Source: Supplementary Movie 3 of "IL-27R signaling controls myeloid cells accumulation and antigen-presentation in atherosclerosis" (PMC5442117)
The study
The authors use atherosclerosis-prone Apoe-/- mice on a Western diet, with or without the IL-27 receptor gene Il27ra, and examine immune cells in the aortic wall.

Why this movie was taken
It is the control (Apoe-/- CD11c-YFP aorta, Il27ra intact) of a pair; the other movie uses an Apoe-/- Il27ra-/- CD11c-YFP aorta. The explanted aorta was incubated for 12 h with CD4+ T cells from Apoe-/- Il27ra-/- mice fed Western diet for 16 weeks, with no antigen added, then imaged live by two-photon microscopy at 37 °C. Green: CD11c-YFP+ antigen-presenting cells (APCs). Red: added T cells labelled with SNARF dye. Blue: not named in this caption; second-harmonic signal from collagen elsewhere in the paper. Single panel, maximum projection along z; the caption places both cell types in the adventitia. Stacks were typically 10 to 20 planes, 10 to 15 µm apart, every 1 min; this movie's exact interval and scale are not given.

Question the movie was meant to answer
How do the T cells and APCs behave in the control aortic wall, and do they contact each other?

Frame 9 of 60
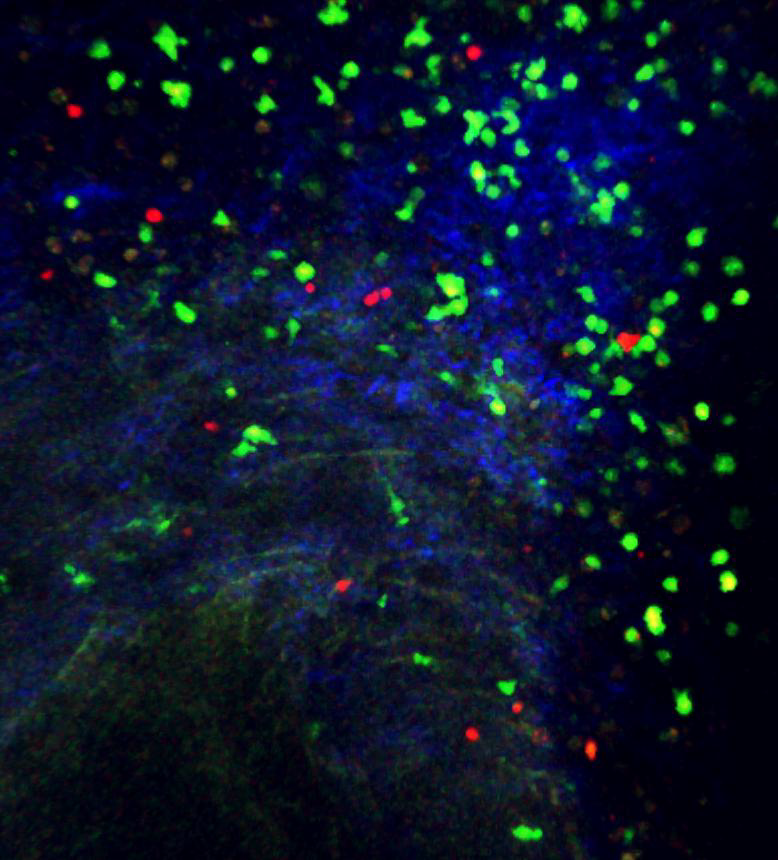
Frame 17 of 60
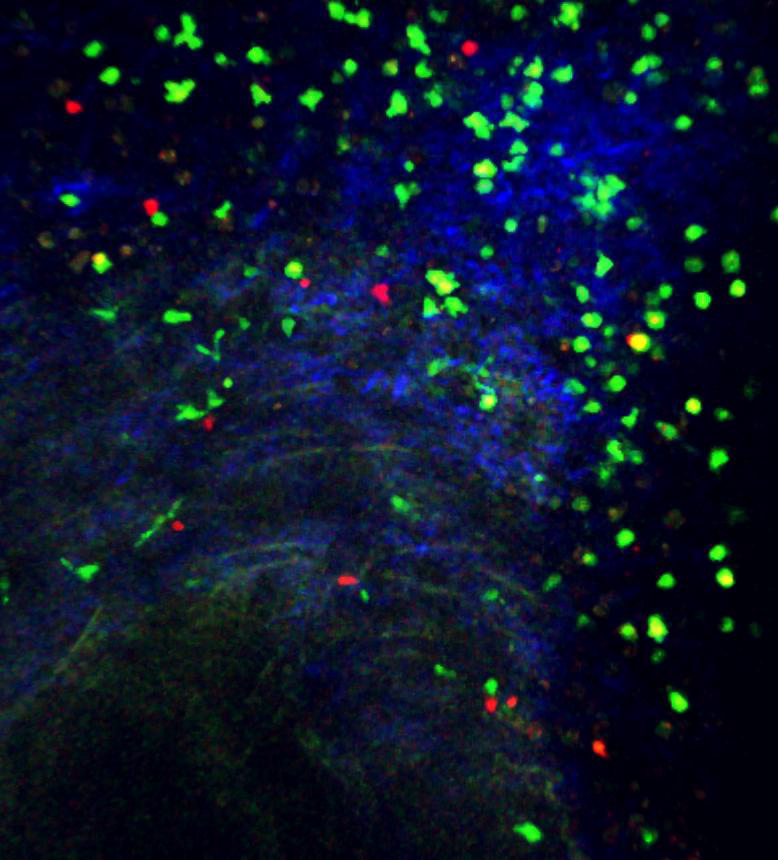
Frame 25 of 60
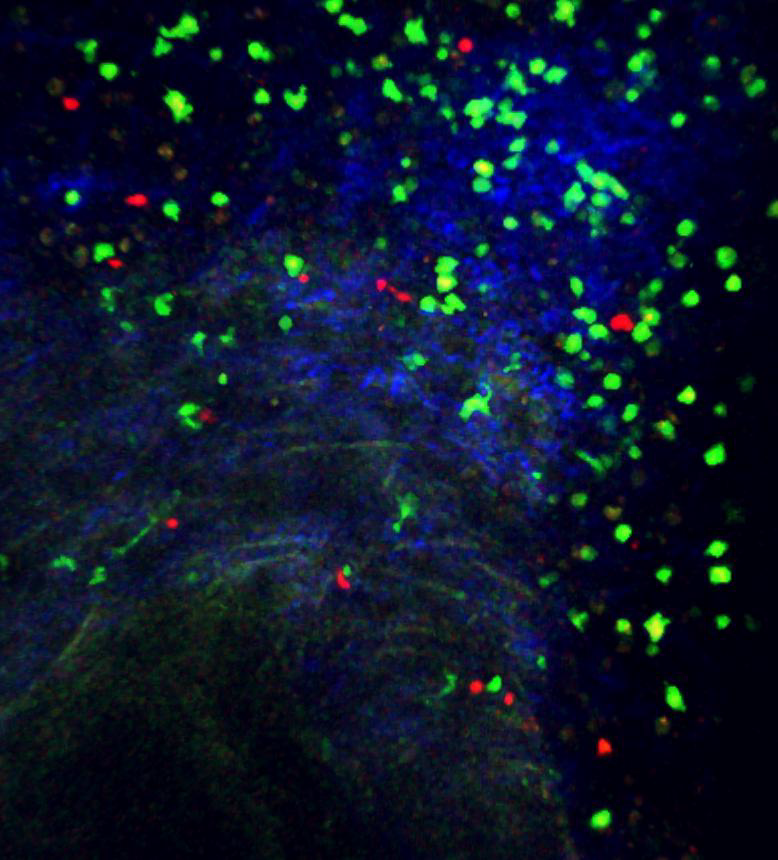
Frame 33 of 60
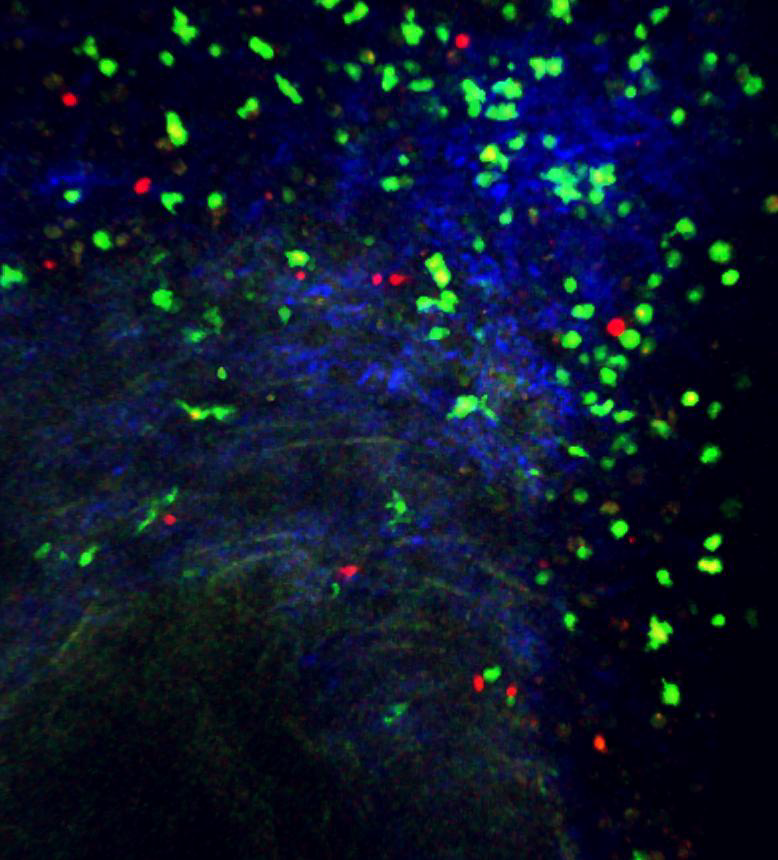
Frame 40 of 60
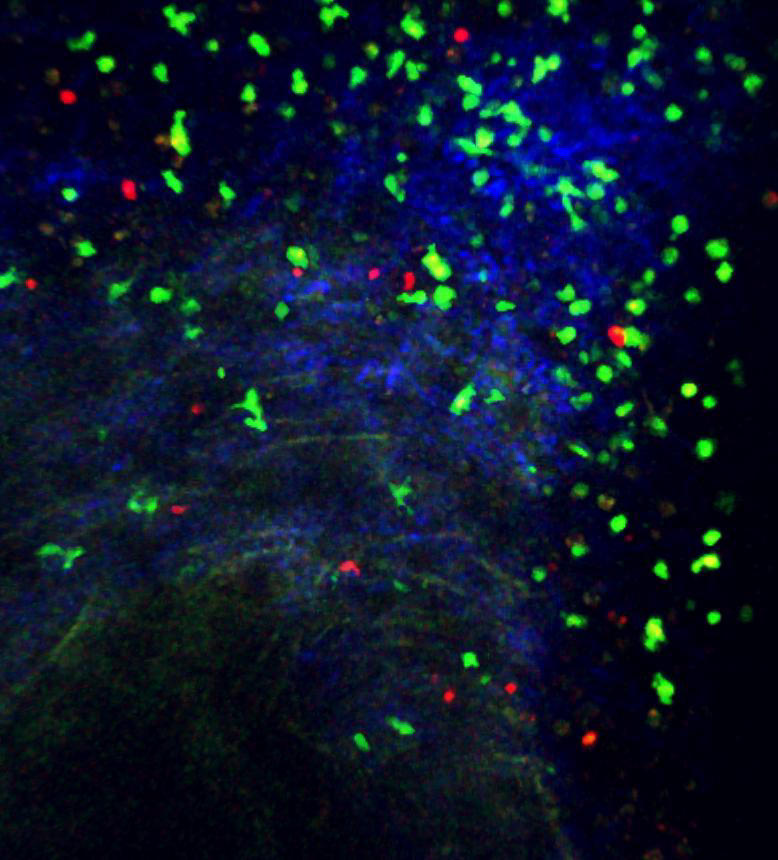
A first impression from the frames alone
APCs gather into a tight group with no T cell in it, then disperse. A few separate APCs near this spot come together into a many-lobed aggregate by about frames 16-25. It stays tight to about 34-36 and loosens by about 38-43. A neighbouring APC group nearer the outer edge looks denser from about 44-49 on. No SNARF+ T cell is visible at the focus, so T-cell recognition does not obviously drive the gathering. Inference: the APCs may respond to a local cue such as a dying cell, matrix damage, lipid debris or a chemokine source, as in swarm-like clustering of other myeloid cells. Cells stacked at different depths could also look like a cluster.

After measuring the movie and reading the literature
Immune cells huddle briefly, perhaps by chance
At one spot in the wall of one diseased mouse artery, a few immune cells crowd closer for about 30 frames and some then leave, but the gain is only about one to three cells, a core stays, and the inward movement is no stronger than at many other crowded spots.

The reader saw CD11c-YFP+ antigen-presenting cells (APCs) gather into a tight group without T cells and then disperse, and suggested a swarm towards a local cue. The two tests that matter most, depth and cell death, cannot be run on a projected file without a death marker, and chance crowding was not simulated.

There is a real crowd, at one focus in one movie. After drift correction and removal of frame 8, an exact copy of frame 1, green area in a 40-px disc rises about 1.4-fold to frame 25, stays high to frame 38 and is back by about frame 43; in a 25-px disc the rise is larger. The gain is about one to three cells. No exposed SNARF signal lies within 90 px in 20 of 20 sampled frames, though red above 150 overlaps green in 7 of 20, so a hidden T cell is not excluded.

The story is less tidy. Several APCs are there in frame 1. One leaves downward in frames 13-17 while the group is supposedly gathering, others enter, and two or three are still present at frame 60. The group loosens at frames 27 and 34, and holds the field's largest component in 4 of 6 frames checked, including frame 59 after the supposed dispersal. No later densification was found at the outer edge.

Was it a pull or chance? Inward drift within 110 px is 0.42 px per frame from 18 tracks, at the 85th percentile of 40 crowded spots. The measure needs about 0.65 to stand out, so a strong pull is unlikely but a weak one is untested. Against my reading, no other density maximum matches the focus for transient gain, an unmatched null put inward motion at the 94th-97th percentile, and motion within 70 px is outward at dispersal. The focus was also picked because it stood out, and 7% of dense grid sites equal it.

I favour ordinary crowding exaggerated by projection (about 65%), with a small response to a local cue at about 18%. Cells visibly come and go, so depth stacking alone is not enough.

In the one other time-lapse, foci viewed were weaker, mostly one or two cells changing shape; the other two movies are stills in rotation. The paper's passages and Figs 3 and 5 concern APC number and T cell-APC contact. The nearest paper opened, PMC12759086, shows APC clusters forming and resolving in skin over weeks. What is left as new is a single description. Three-dimensional stacks with a death dye would settle it.

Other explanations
1. Local cue (dying cell, lipid debris, matrix damage, chemokine) drawing a few cells: about 18%. For: strongest density-peak excursion outside itself, consistent inward sign, near-annulus outward motion later. Against: inward motion within the peak-matched null, a cell leaves during assembly, large component again at frame 59; no death or chemokine marker.
2. Mainly projection of cells at different depths: about 12%. For: maximum projection of planes typically 10-15 um apart; APCs spread in depth in Movies 1-2. Against: cells move in and out in xy. No z data, so contact is unproven.
3. T-cell-driven gathering: about 3%. Against: nearest SNARF+ object at least 136 px away in 15 of 15 sampled frames; median red in focus APCs (30-46) matches others (36-41). For or unresolved: peak red at the focus passes 150 in 7 of 20 sampled frames, up to 195, always with green, so a T cell hidden under an APC, or an unlabelled one, is not excluded.
4. Drift, bleaching or duplicated frame: about 2%. Field corrected, upper-right YFP area steady at 12.4k-13.4k in six-frame means, duplicate removed.

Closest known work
PMC12759086 (opened at passages), nearest opened: CXCL10+ cell clusters with MHC II+/CD11c+ cells form and resolve in inflamed skin. Same: myeloid clusters forming and dissolving. Differs: days to weeks, adjuvant immunisation, T cells accumulate in clusters, chemokine reporter.
PMC8648768 (opened at passages): commentary on neutrophil swarming and its arrest; cites macrophage cloaking of microlesions (Uderhardt 2019, reference only). Differs: cell type, hundreds of cells, known stimulus.
PMC5442117 (opened): source, T cell-APC contacts only.
Left as new: only one description of a short, small, T-cell-poor APC crowd in explanted atherosclerotic aorta; no mechanism.
Not opened: the group's earlier explant study (the paper's ref. 9; the two PMC ids I tried from memory are not in the collection), and McArdle 2019 on macrophage motility in lesions (seen as a citation in search hit PMC9304343). Either could already show such behaviour.

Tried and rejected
Disc area at four radii, peak counts, component size, excursion nulls on 561 grid sites (150 dense) and 65 density maxima, radial velocity with two nulls and drift subtraction. The first spike test failed on a data type and was redone; a check was empty. The grid directedness null looked positive for the wider annuli (94th-97th) but fell to 85th-90th against density peaks. Engulfed T-cell dye: no excess in median red. Not done: motion simulation of chance crowding, 3D distances, hand-checked tracks. Merged cells make automatic tracks unreliable in the tightest frames. One earlier claim of mine, no outward motion at dispersal, held only for the 20-110 px annulus and is corrected here.

